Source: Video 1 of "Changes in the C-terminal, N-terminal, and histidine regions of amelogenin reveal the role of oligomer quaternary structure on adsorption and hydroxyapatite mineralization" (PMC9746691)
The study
The authors test which parts of amelogenin, a protein needed to form tooth enamel, control its interaction with the mineral hydroxyapatite (HAP). They compare the full-length recombinant protein, rpM179, with variants lacking chosen N-terminal residues, histidines or the C-terminus, using in situ atomic force microscopy (AFM) and mineralization assays.

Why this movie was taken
It is the wild-type reference for the low-concentration series. It is cell-free: the (100) face of a micron-sized single HAP crystal is imaged by AFM in solution with rpM179 at 15.6 µg/ml (ppm) in 25 mM Tris-HCl, pH 8.0, at ambient temperature. Single panel, no fluorescent marker; colour is the AFM signal, presumably height with brighter meaning higher (no colour scale is given). Time zero is protein injection into the liquid cell. The printed clock runs from 2.13 to 245.75 min over 33 frames, on average about 7.6 min apart. Scale bar 200 nm.

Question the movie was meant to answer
What does wild-type amelogenin do on this crystal face over time, in what form, and how much of the surface is occupied?

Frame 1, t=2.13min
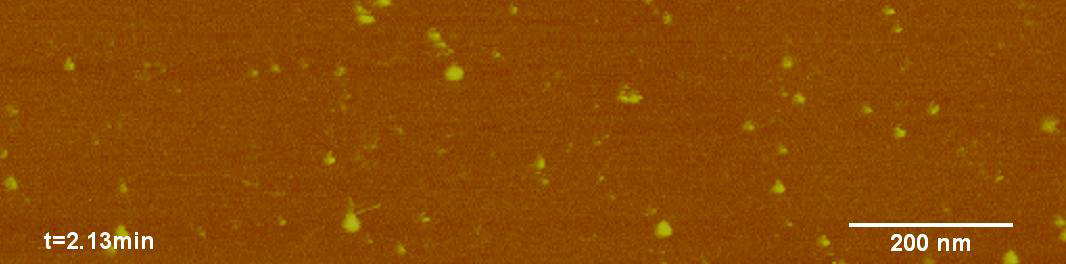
Amelogenin is the main matrix protein of developing enamel, where it helps guide the growth of apatite crystals. Its N-terminus is tyrosine-rich and takes part in self-assembly, its middle is rich in proline and histidine, and its short C-terminus is charged and hydrophilic. In other work at around pH 8 it forms oligomers and nanospheres in solution, and on apatite and other surfaces nanospheres can come apart into smaller units (reviewed in PMC4109566). Here the cellular context is stripped away: wild-type rpM179 meets the (100) face of one hydroxyapatite crystal, so its binding form and final occupancy can serve as the reference for the truncated and histidine-altered variants.

Two minutes after injection, amelogenin has begun to adsorb but leaves almost all of the mineral bare. About forty isolated particles, covering only 1-2% of the face, sit on an otherwise flat crystal with no obvious alignment. Most look about 10 nm wide and a few about 20 nm, widths the AFM tip inflates, which suggests a mix of small oligomers and larger assemblies rather than one uniform species. Fainter specks may be smaller or weakly held protein. One large particle has thin strands beside it, possibly protein chains extending from it, though tip dragging could also produce them.

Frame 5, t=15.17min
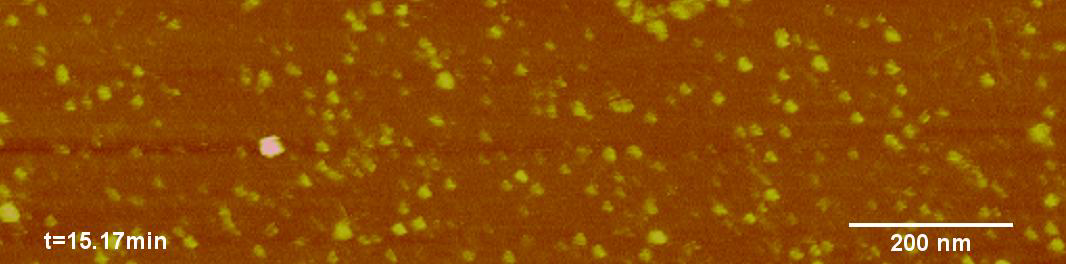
Amelogenin keeps binding to the crystal, mainly by occupying new sites rather than enlarging particles already there. The population has risen several-fold, from about 40 to nearly 190, mostly between 2 and about 8 min. The gain then slows, although about 90% of the face is still bare. Many early particles remain in place at similar widths, pointing to firm attachment with little surface diffusion. New arrivals are mostly small and similar in size, consistent with oligomers adsorbing from solution.

Protein does not land evenly. By 4.88 min a dense patch of touching particles has formed at the upper edge, on mineral that was bare at 2.13 min. It keeps growing and is about four times as crowded as the surface beside it at 15.17 min. Protein-protein attraction, a local mineral feature or a cluster that landed together could explain it. One much taller particle, about 30 nm wide, appears between 7.5 and 11.8 min and persists, probably a preformed nanosphere or aggregate that landed whole.

The strands beside the early large particle recur in similar directions, and a separate bent strand, absent at 2.13 min, appears by 4.88 min and persists, so tip dragging now looks less likely; their composition remains unknown.

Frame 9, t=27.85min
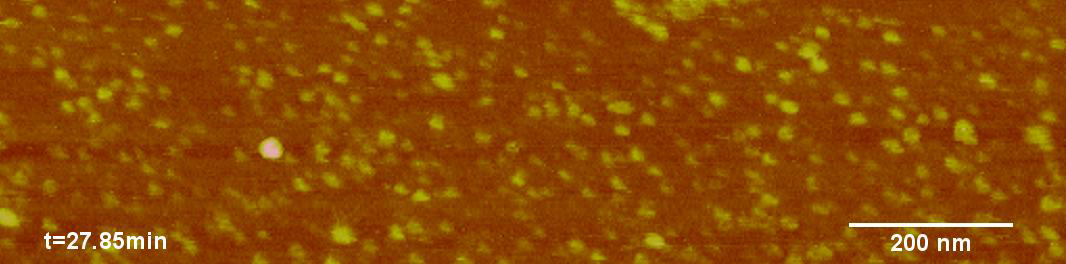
Amelogenin is still accumulating, but slowly: most of the change is small, low particles filling gaps between those already bound, and bare mineral still dominates. Many established particles, including the tall one, hold position and width over these 12 min, so neither coalescence nor spreading into a film is evident. A slower net gain so soon, with most of the face open, suggests that protein supply or the number of favourable sites limits binding, not crowding.

Attachment is not uniformly firm. Near the tall particle, one small neighbour becomes streaky, then disappears by 27.85 min, through desorption or displacement by the tip. Elsewhere, an irregular particle about 25 nm wide appears between 18.3 and 22.6 min and stays, probably a preformed assembly landing whole.

The strands on the early large particle change number, bend and direction between scans, which corrects my earlier "similar directions" and suggests flexible, tethered chains. The separate bent strand fades, though poorer resolution could hide it.

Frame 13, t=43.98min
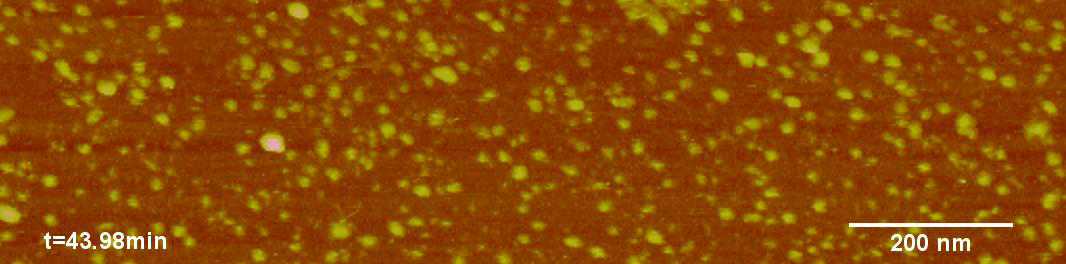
Amelogenin continues to adsorb slowly as separate particles, with no film or widespread coalescence, and most of the mineral is still open. Small particles now sit in many former gaps, although sharper imaging from about 41 min exaggerates both the gain and the apparent narrowing of particles. A larger one, roughly 20-25 nm wide, appears between 27.85 and 31.73 min and stays in place; its sudden arrival suggests that a preformed assembly landed whole.

The landmarks hold position, but the small particles between them are less settled. Near the tall particle, one weakens and becomes diffuse after 31.73 min, two others fade while faint neighbours become distinct, and one broad spot resolves into two. Partial loss, exchange with solution or short-range rearrangement could each explain this. A small particle also becomes clear against the tall one's flank, perhaps held by protein-protein contact.

Flexible strands still extend from the early large particle, supporting a persistent tether.

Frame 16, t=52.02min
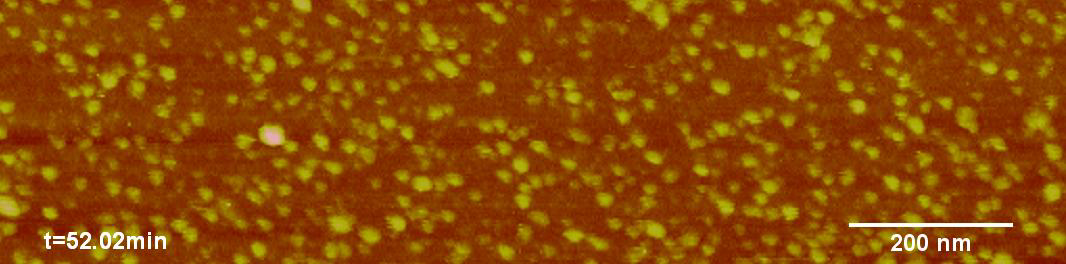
Amelogenin is still filling gaps with separate particles, and this interval shows how some sites become occupied. Below the tall particle, several spots that were faint specks at 43.98 min turn into distinct particles by 46.83 to 49.27 min and are still there at 52.02 min. Small or loosely held protein probably gains more amelogenin there or settles into firmer contact; a fresh oligomer landing beside it would look similar.

Larger assemblies stay put, and the small particle against the tall one's flank appears in every scan, which strengthens the case for stable attachment. Its neighbours lie closer together, some touching, but most stay distinguishable, so there is still no film, and bare mineral dominates.

Nearly all particles look wider after 43.98 min, including long-established ones, so a blunter tip is likelier than general growth and inflates apparent occupancy. The strands on the early large particle become faint and short, perhaps because they folded back, although the same loss of resolution could hide them.

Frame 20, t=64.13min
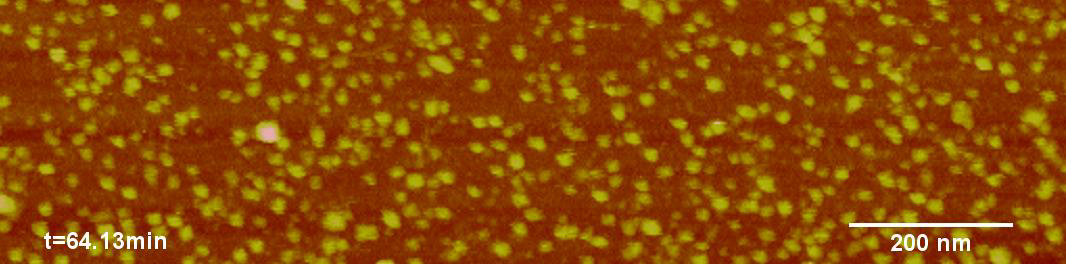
Amelogenin is still adding small particles to the crystal, but the net gain is slight, and the surface looks more like slow infilling with local adjustment than a new stage of assembly. Near the tall particle, one faint speck becomes distinct by 59.13 min and another strengthens by 56.47 min; both remain at 64.13 min. Such weak sites probably gain protein or firmer contact. Several small particles also become clear in a formerly diffuse patch nearby.

The local exchange is not one-way. One small particle becomes faint at 59.13 min, looks like two weak spots at 61.47 min, then is distinct again with a small companion at 64.13 min. Mobile or partly desorbing oligomers could explain this, as could varying tip contact. An elongated particle likewise resolves into two at 64.13 min, which may be sharper imaging rather than splitting.

The tall particle, its flank neighbour and the larger assemblies stay anchored. Even closely packed particles mostly remain separate, and open mineral still dominates, so there is no sign of spreading into a film.

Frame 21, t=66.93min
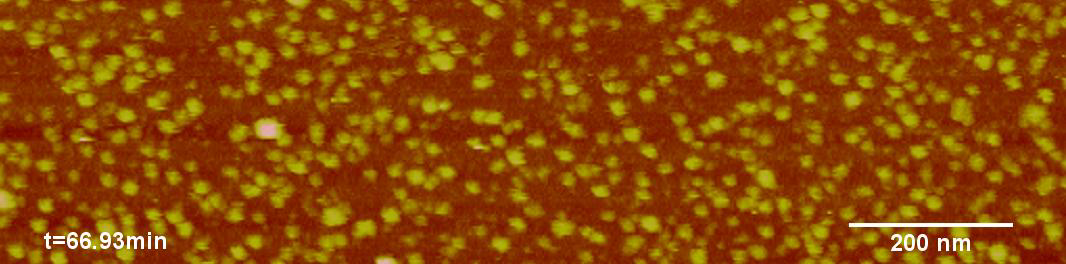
Amelogenin shows no net gain over these 3 min: nearly all particles reappear at their sites, and the few gains are matched by losses, so the population is close to balance. A few bound sites do change. The tall particle's left-hand neighbour, held there since about half an hour after injection, stays put beside it and looks a little broader, with no new landing nearby.

Farther left, a touching pair reverses: its smaller member becomes broad and well defined while the larger one weakens. Protein could have passed between them, but partial loss from one and fresh binding to the other, or a short shift along the surface, would look the same. Roughly one particle in ten broadens by 4 nm or more while hardly any narrow. Because neighbours do not widen equally, added protein is possible, but a blunter tip probably accounts for most of it. Short streaks beside several particles suggest loosely held material being moved by the tip.

The tall particle remains anchored, particles stay mostly distinct, and bare mineral still dominates. A tall assembly seen at the lower edge lies where drift is carrying new mineral into view, so it need not have just landed.

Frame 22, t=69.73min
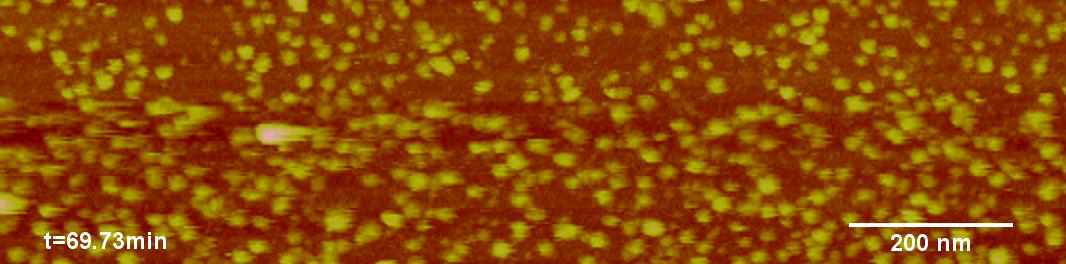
Amelogenin shows no clear change in binding over these 3 min. Well above the level of the tall particle, the same separate particles occupy nearly the same sites, with open mineral between them, so the population there is essentially stable. From slightly above that level down, particles and even the tall assembly develop tails in the same direction, worst around the tall particle and easing toward the lower edge. That points to poor tip tracking, perhaps with protein stuck to the tip, rather than fusion or spreading.

The tall particle keeps its position, as do many blurred neighbours. Its long-standing left-hand neighbour is still there, which supports lasting attachment, and the flank neighbour remains partly visible. The pair that seemed to exchange protein is now smeared together and cannot show whether that change lasted. The short streaks I linked to loosely held protein at 66.93 min could equally have been early tracking trouble, and this scan's apparent rise in occupancy should not be counted as adsorption.

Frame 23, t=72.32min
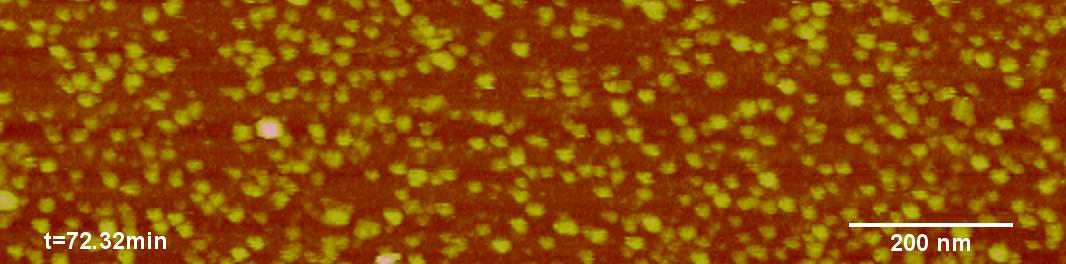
Amelogenin kept its arrangement on the crystal through the poorly tracked scan, which supports firm attachment. The tails are gone by 72.32 min, and compact, separate particles reappear at nearly the same sites with bare mineral between them, so the apparent fusion at 69.73 min was indeed an imaging effect. The tall particle is again about 30 nm wide with its flank neighbour beside it, and its long-standing left-hand neighbour is compact again.

The nearby smeared pair resolves into two touching particles of similar size. They have therefore not coalesced, and the reversal I described at 66.93 min may have been partly tip contact rather than protein passing between them.

Local binding may continue: above the tall particle, a faint, diffuse spot becomes a distinct particle, through added protein, firmer contact or simply better tracking. The tall assembly at the lower edge, seen at 66.93 min and out of view at 69.73 min, is back as the field drifts upward again by about 6 nm. Drift, not a landing now, explains its return.

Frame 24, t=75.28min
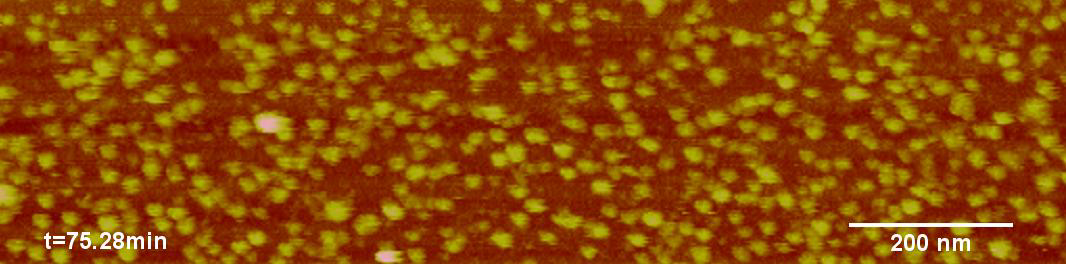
Amelogenin leaves its overall arrangement almost unchanged over these 3 min, with slow adjustment at a few weak sites. To the left of the tall particle, just above the touching pair, a faint speck at 72.32 min becomes a distinct particle roughly 18 nm wide. As at earlier weak sites, added oligomer or firmer contact with the mineral could explain this. Above the tall particle, the low end of an elongated particle becomes more prominent and now reaches its neighbour, while a few nearby small particles look weaker or more diffuse, so gain may be accompanied by partial loss or poorer tracking.

The touching pair still resolves as two similar particles, further evidence against rapid coalescence. The left-hand neighbour of the tall particle persists. The tall particle extends sideways, but its flank neighbour remains and other particles trail the same way, so tip tracking is likelier than growth, and the same blurring inflates occupancy in this scan.

The whole field shifts by about 6 nm, bringing more of the tall assembly at the lower edge into view, which again fits drift rather than a landing. Bare mineral still dominates.

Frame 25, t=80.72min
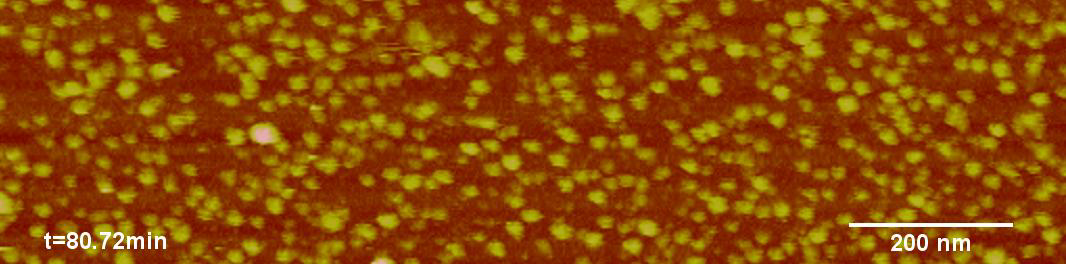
Amelogenin is close to a steady arrangement here, with no convincing net gain in 5 min. After allowing for about 14 nm of whole-field drift, nearly every particle near the tall one occupies its earlier site. The tall assembly at the lower edge moved with the field, confirming drift rather than a landing.

The tall particle is compact again, so its sideways extension was poor tip tracking, and its flank neighbour remains. Its long-standing left-hand neighbour is also unchanged, and the particle that became distinct at 75.28 min is still there, though fainter, so weak sites are less securely filled than established ones.

Neighbour contacts are less reliable. The gap beside the elongated particle has reopened, so the contact I described was reversible or a tip effect. Just above it, two particles now look joined, and the touching pair is less clearly divided. Protein contact could explain this, but one scan cannot establish fusion. A couple of faint spots sharpen slightly, perhaps from firmer binding or better tracking, while bare mineral still dominates.

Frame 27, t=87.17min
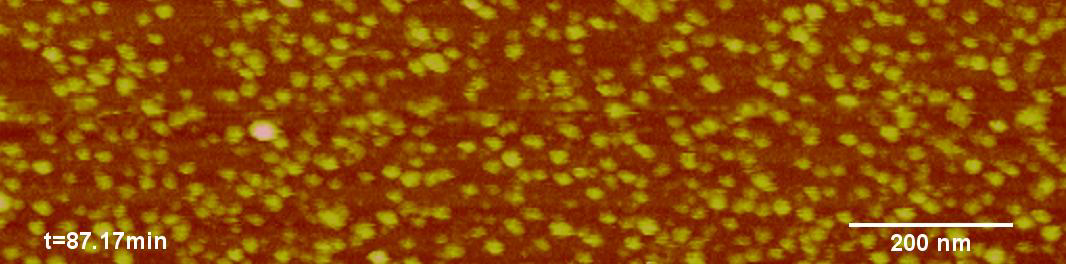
Amelogenin holds its near-steady arrangement on the crystal, with no convincing net gain in these 6.5 min, so loss and arrival of small particles must be nearly balanced or both very slow. The tall particle's left-hand and flank neighbours both remain attached, consistent with strong contact to mineral or neighbouring protein.

The two particles that looked joined above the tall one separate by 83.85 min and remain distinguishable at 87.17 min, so they had not fused. Crowding can bring assemblies into contact without merging them, and tip blur can hide the gap.

The weaker sites are less steady. To the right of the tall particle, two small particles become fainter or irregular over both scans, perhaps through partial desorption, while two faint spots emerge farther to its left, possibly newly bound small oligomers. Particles narrow at 83.85 min and broaden again at 87.17 min across the field, so this is tip resolution rather than growth. Bare mineral still dominates.

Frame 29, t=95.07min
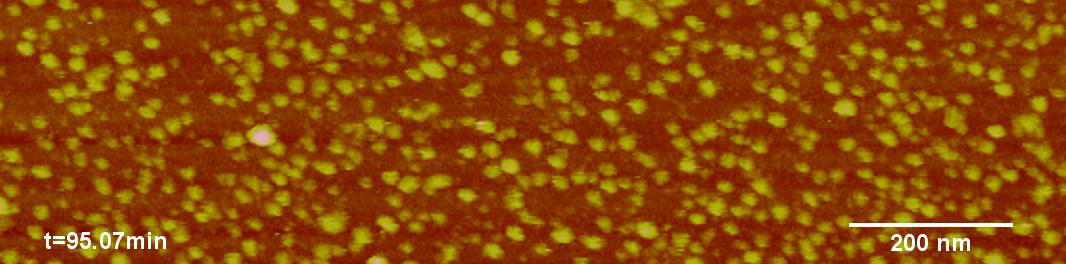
Amelogenin stays near its steady arrangement, with slow strengthening at a few weak sites rather than a clear rise in occupancy. Up and to the right of the tall particle, two faint, streaky spots become distinct by 90.25 min and remain at 95.07 min, probably through added oligomer or firmer contact. Farther right, well away from the tall particle, one particle broadens over both scans to roughly 25 nm. Neighbours do not widen with it, so local protein addition is likelier than tip blur.

Other sites do not gain. A small particle to the right of the tall one stays weak and narrow without being lost, and an elongated particle now resolves into two, probably separate oligomers seen more sharply. Near mid-field, streaks recur at one site in both later scans, perhaps from loosely held protein.

The tall particle, its flank neighbour and the assembly to its left remain anchored after about 6 nm of drift. Open mineral persists, still without a film.

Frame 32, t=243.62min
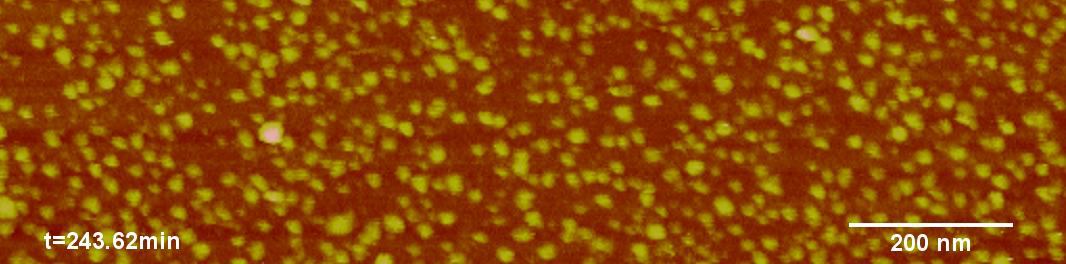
Amelogenin stays as separate, anchored particles through this much longer interval, but local gain and loss gradually remodel the population. Between 95 and 102 min little changes. The unrecorded 141 min that follow bring clearer differences, whose exact timing is unknown: about 13% of the prominent particles are no longer found at their sites, and nearly a fifth of those now present sit at new or formerly weak ones.

The tall particle and a large elongated assembly near mid-field keep their places after roughly 10-15 nm of shared drift, so attachment lasts for hours. Around the elongated assembly, weak particles have become as prominent as their neighbours, while a broad assembly just above it has shrunk. Another mid-field particle, round before, is now elongated. Larger irregular patches farther right are reduced, and the tall assembly at the lower edge appears lower. Oligomers arriving from solution, protein leaving large assemblies and short-range rearrangement could all contribute. Taller spots at previously occupied sites, one in the upper right and a fainter one below the tall particle, may be second-layer deposits, but each is seen only once.

Occupancy rises little, remaining about a quarter even with tip broadening. Abundant bare mineral and no film suggest that favourable sites, affinity or supply, rather than crowding, limit binding.

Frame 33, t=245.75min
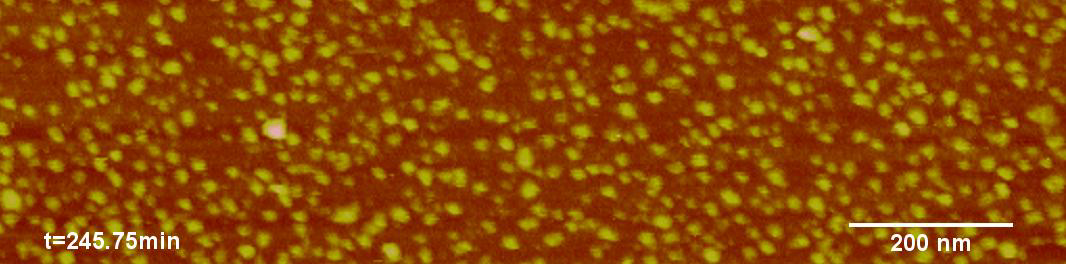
Amelogenin keeps its overall arrangement in this last 2 min, and only a few weakly held sites change. After about 6-10 nm of field drift, nearly all particles, including the tall one and the elongated mid-field assembly, reappear at their earlier sites. The taller spots in the upper right and below the tall particle are seen again, so they are real deposits rather than one-scan artefacts, though whether they form a second layer remains unproven. The assembly at the lower edge is now wholly in view and still lower than it was at 102 min, so it probably lost protein or was flattened during the unrecorded gap.

Near the right edge, a faint speck becomes a distinct particle, probably through added protein or firmer contact. Close by, a small companion beside a larger particle fades to streaks, one of a touching pair weakens, and an irregular, notched assembly looks rounder and more compact. Exchange or rearrangement of oligomers could explain these changes, but varying tip contact could too.

Over four hours, then, wild-type amelogenin binds the (100) face mainly as discrete, anchored assemblies, reaching sparse coverage without forming a film. Early binding is fast, slower infilling about doubles the population over the next 50 min, and mostly local turnover follows.

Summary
Amelogenin, the main matrix protein of forming enamel, self-assembles and binds apatite. Here wild-type protein met a bare hydroxyapatite (100) face without cells. By 2.13 min it had deposited about forty isolated particles, and by about 8 min roughly 150, probably as oligomers adsorbing from solution, with one dense patch forming by 4.88 min. A few larger assemblies arrived suddenly, including a tall one between 7.5 and 11.8 min, which probably landed whole.

Net binding then slowed but did not stop: from about 15 to 65 min small particles filled bare gaps and roughly doubled the population. From about 65 to 102 min the arrangement was nearly steady. The tall particle and most neighbours held their sites, while weak sites strengthened, faded or rearranged. Apparent smearing at 69.73 min was poor tip tracking, since separate particles were back at 72.32 min. After an unrecorded interval from about 102 to 243.62 min, nearly a fifth of prominent particles were at new or formerly weak sites and some large assemblies had shrunk or become lower, but overall coverage had risen little. At 245.75 min particles were still separate, with most mineral open.

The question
Wild-type amelogenin adsorbs as discrete, mostly anchored particles, typically 10-20 nm wide with a few larger assemblies, and forms no continuous film in four hours. Coverage rises from 1-2% at 2.13 min to about 9% at 15.17 min and about a quarter by 64 min and at the end. The later values are inflated by tip broadening, and a stricter height cut gives about 16% at 245.75 min.

The movie answers form and time course clearly at this concentration: 2.13 and 15.17 min show early binding, 52.02 and 87.17 min the slowing, and 245.75 min the sparse endpoint. It answers occupancy only partly, because tip shape changes and 141 min are missing. Without a height scale, oligomer size is unresolved, and one movie cannot show which protein regions matter.

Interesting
1. Binding levels off while most mineral is bare. A fixed scarcity of sites is not a sufficient explanation: in the companion movie at 125 µg/ml the same protein makes a nearly continuous granular layer within minutes. A concentration-dependent balance of binding and loss, depletion of dilute protein, or repulsion by bound protein fits better. I am confident of the slowing, not its cause. Replenishing protein by flow, then changing its concentration or ionic strength, would help separate these.

2. Stable and labile protein coexist. The tall particle persists for hours without visible breakdown, whereas some small neighbours fade or strengthen within minutes. Size alone does not guarantee stability, since another tall assembly became lower between 102 and 243.62 min. Binding strength may depend on oligomer contacts. Persistence is certain; exchange is moderately likely, since tip contact can mimic it. Protein-free rinsing, varied imaging force and single-molecule fluorescence exchange would test it.

3. Thin strands beside an early large particle change bend and direction between scans. They could be flexible protein chains or small chain-like assemblies spreading from it, but contamination or tip dragging remains possible. My confidence is low. High-speed, low-force AFM, protein-free controls and protease treatment could identify them.

